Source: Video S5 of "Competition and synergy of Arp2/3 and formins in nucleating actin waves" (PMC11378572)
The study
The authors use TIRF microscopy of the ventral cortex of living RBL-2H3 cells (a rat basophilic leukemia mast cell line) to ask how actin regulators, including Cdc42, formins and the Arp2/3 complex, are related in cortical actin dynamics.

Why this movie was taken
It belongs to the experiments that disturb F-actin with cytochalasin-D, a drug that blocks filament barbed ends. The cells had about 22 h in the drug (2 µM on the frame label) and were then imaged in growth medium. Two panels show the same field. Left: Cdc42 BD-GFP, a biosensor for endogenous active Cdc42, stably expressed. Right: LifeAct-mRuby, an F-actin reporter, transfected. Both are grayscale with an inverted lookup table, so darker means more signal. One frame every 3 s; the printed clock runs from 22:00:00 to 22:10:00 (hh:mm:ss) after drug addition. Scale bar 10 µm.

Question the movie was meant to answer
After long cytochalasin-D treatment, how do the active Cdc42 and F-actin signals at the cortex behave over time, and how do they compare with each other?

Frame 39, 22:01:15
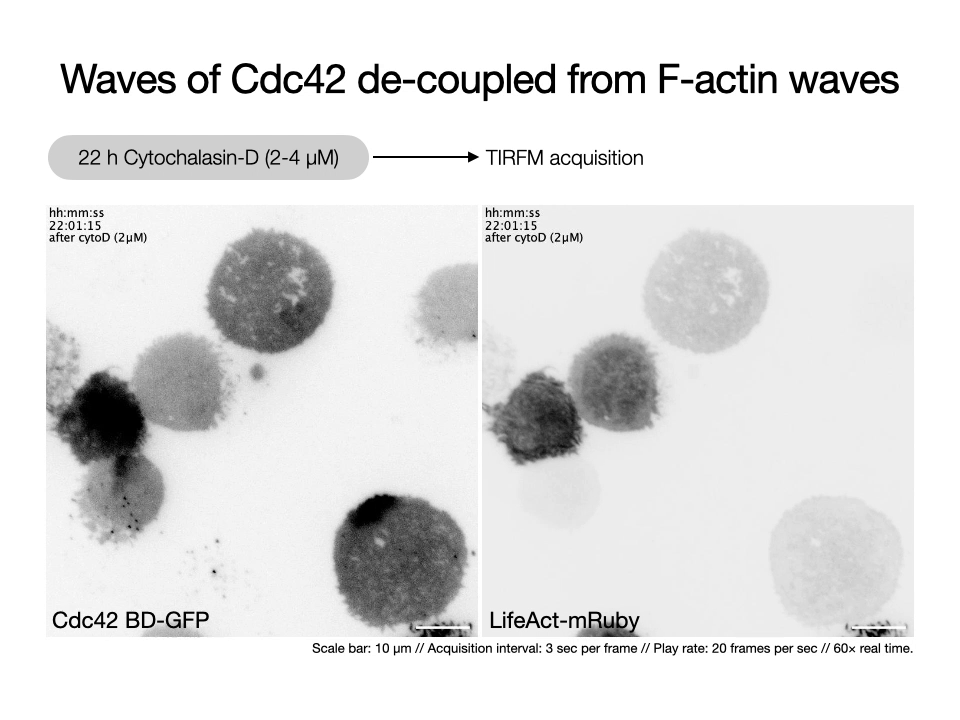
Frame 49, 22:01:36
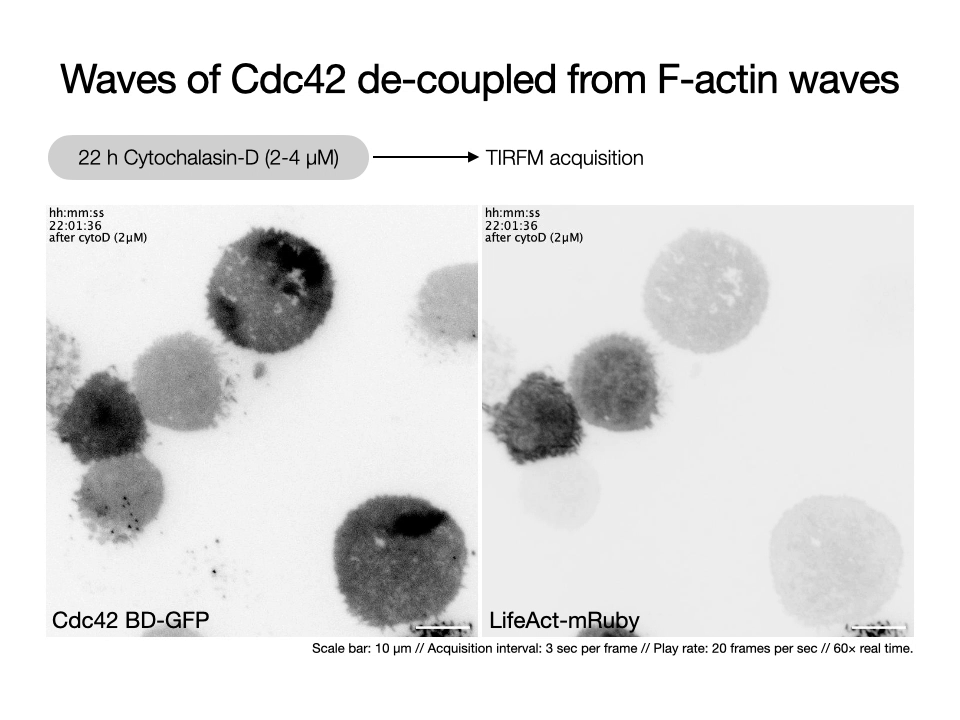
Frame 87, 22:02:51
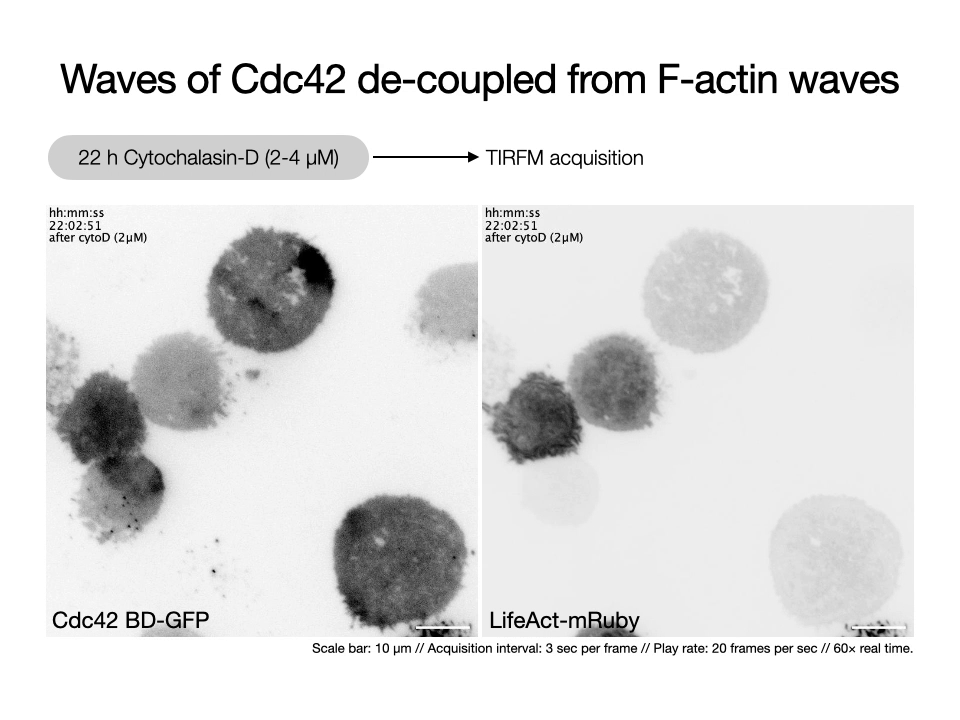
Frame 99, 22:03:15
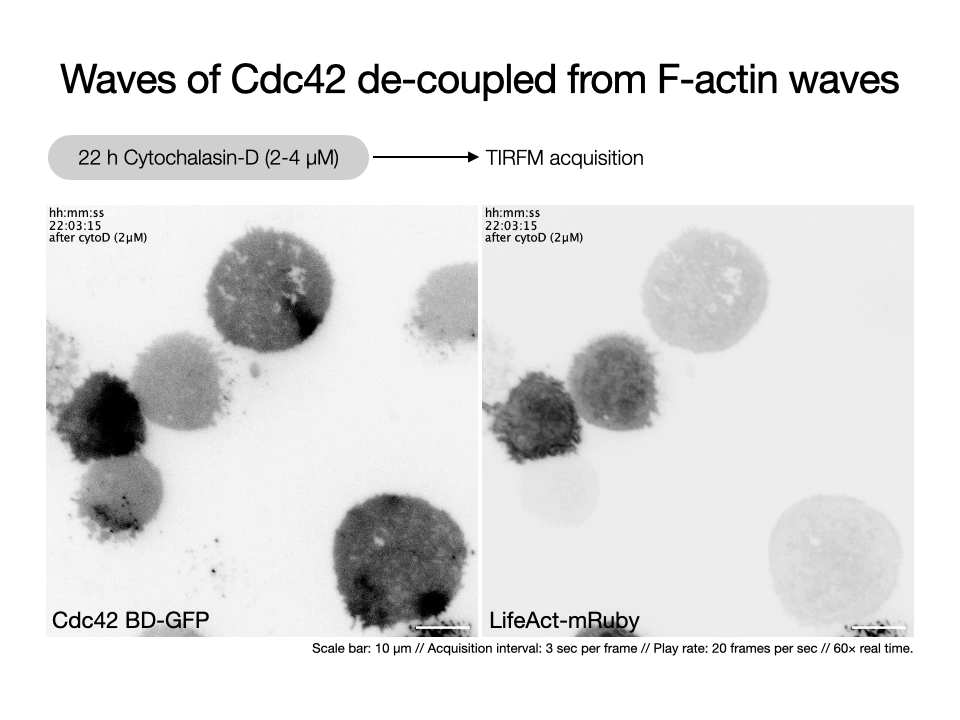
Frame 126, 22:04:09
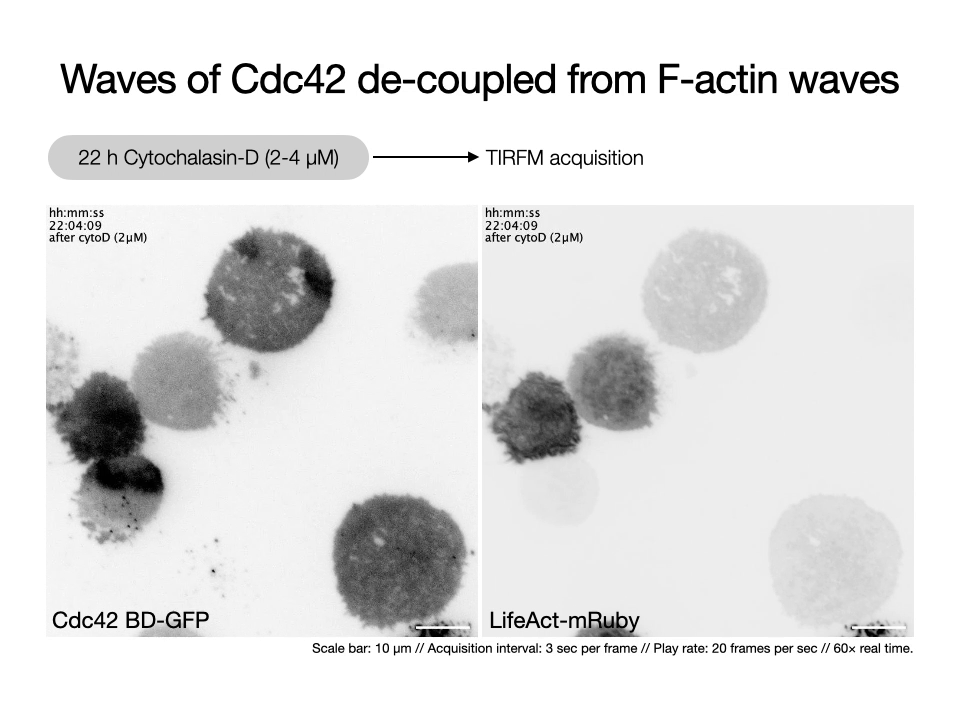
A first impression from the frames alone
Cdc42 activity circulates around the cell and appears to reverse its sense. Seen: before about 22:04 activity on the neighbour-facing flank moves down into the lower margin (22:00:33-22:00:48 and 22:03:24-22:03:42). From about 22:04:54 the order is lower margin, neighbour-facing flank, up that flank, top, far rim, and lower margin again (22:04:54, 22:05:06, 22:05:18, 22:05:42, 22:05:48, 22:06:00, 22:06:09), with flank climbing repeated near 22:06:09-22:06:33, 22:08:06-18 and 22:09:24-30. That is about one full turn in 60-75 s. Counter-rotating activity on the far rim at 22:02:51-22:03:42 shows the pattern is not pure rotation. Inference: a rotating (spiral or re-entrant) wave may have replaced collisions of two rim waves. Notes described each piece separately, but not a sustained sense of rotation.

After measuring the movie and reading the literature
Cdc42 wave circles one drugged cell for minutes
In one of four mast cells measured after actin-blocking drug treatment, a wave of active Cdc42 tended to run clockwise around the cell edge for about five minutes; an earlier spell in the other sense is visible but no longer than chance could give.

What failed or is missing comes first. The change of sense is not beyond chance, the rotation did not repeat in three other cytochalasin cells, singularity lifetimes had no null, re-entry cannot be tested here, and the pages with Fig. S3-S4 were not viewed.

After overnight cytochalasin-D, the upper cell's cortex still lights with patches of active Cdc42 about once a minute. I tested whether they circulate, using the 201 distinct 3-s images.

A polar kymograph of the rim shows sloped bands. Activity runs from the left flank under the cell at 36-66 s, counterclockwise. Between 141 and 460 s, four of five tracked domains run clockwise and one has no net motion. Rim phase winds once counterclockwise from about 33 to 115 s, is unwound for about 25 s, then winds once clockwise with brief gaps to about 460 s, or 4.7 cycles of 68 s. After that the pattern is mixed.

The clockwise run, 318 s, exceeds the 95% limits of two nulls (123 and 168 s) and the longest of 300 ignition simulations (165 s). The early counterclockwise spell, about 82 s, exceeds none. Against rotation: the inner ring is not significant (p=0.13), the lag index is a third of a pure rotor's, whole-movie net charge is marginal (p=0.04), and singularities of both signs coexist late on and also occur in the non-rotating lower cell.

The first reader's account needs correction. The change of sense comes near 22:02:10, not after 22:04. The waves at 22:03:24-22:03:42 collide within the clockwise spell. The cited 22:04:54-22:06:09 lap is broken by passage through the interior and near-synchronous lighting of several rim sites.

So net circulation is seen in 1 of 4 cells. The best explanation, inferred, is a meandering re-entrant wave mixed with collisions and ignitions; a phase gradient without re-entry, or a core on the unseen dorsal membrane, remains open. The cell's pale gaps do not attract the cores. The S6 clip lasts only 5 min and cannot settle repetition.

The paper reports Cdc42 waves without F-actin waves and a longer period. Fig. 3B seems to use this cell, but a straight kymograph and one ROI cannot show circulation, and word searches find no mention of rotation. Rotating and sense-switching PIP3 waves in actin-inhibited Dictyostelium are known (PMC8479871). What is left as new is Cdc42 in one mammalian mast cell: a new case of a known kind.

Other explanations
1. Independent ignitions around the rim. For: near-synchronous lighting at 348-354 s, mixed pattern after 460 s. Against: simulated ignitions reached at most 165 s against 318 s. About 15% for 141-460 s; about 60-70% for the early CCW spell.

2. Fixed-gradient phase wave without re-entry. For: winding alone cannot exclude it. Against: sense changes in the movie; connected domains spread over hundreds of degrees, though domains may merge sites. About 15%; not separable here.

3. Pinning to the pale gap cluster. Against: CW singularities lay a median 9.9 px from the nearest gap versus 8.5 px for any interior point (no test of significance), and cores wandered 36-84 px in their larger dimension. About 10%. Pinning on the dorsal membrane is untested.

4. Artefact (duplicates, saturation, display, drift). Duplicates removed; saturation at most 8% in sampled frames; winding survives rescaling; neighbouring cell, same analysis, shows none. Drift was judged by eye only. Under 3%.

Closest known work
Nearest: PMC8479871 (passages opened): PIP3 waves in actin-inhibited Dictyostelium, with spiral waves, singularities pinned to the contact perimeter, and a change between clockwise and anticlockwise sense. Same: actin-inhibited cell, rotation, change of sense, phase maps. Left as new: the molecule (Cdc42), a mammalian mast cell, and cores away from the rim, in one cell, seen only ventrally.

PMC11079865 (passages opened): modelled PIP3 rotating waves compared with experiment. PMC7929972 (abstract only): theory of GTPase spiral waves. PMC4289068 (abstract only): circular dorsal ruffles with spirals on disk-like cells (actin). PMC11378572 (source, opened): Cdc42 waves without F-actin waves, no rotation passage found. PMC10985548 and PMC13281794 (word search only): mast-cell waves, no spiral or rotation passage found. Earlier mast-cell mitotic-wave papers were not reachable, so they may already describe rotation.

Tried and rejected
Pinning to the gap cluster: no excess closeness. Generality: not found in the lower large cell (rim 21 s, p=1.0; inner ring 54 s, p=0.67; in one other band 126 s, p=0.09), the small lower-left cell (rim 90 s, p=0.25; inner ring 99 s, p=0.085) or the S6 cytochalasin cell (78 s, p=0.09; inner ring 73 s, p=0.11). A first S6 crop clipped the cell and was redone. The lag index was too blunt to date the change of sense.

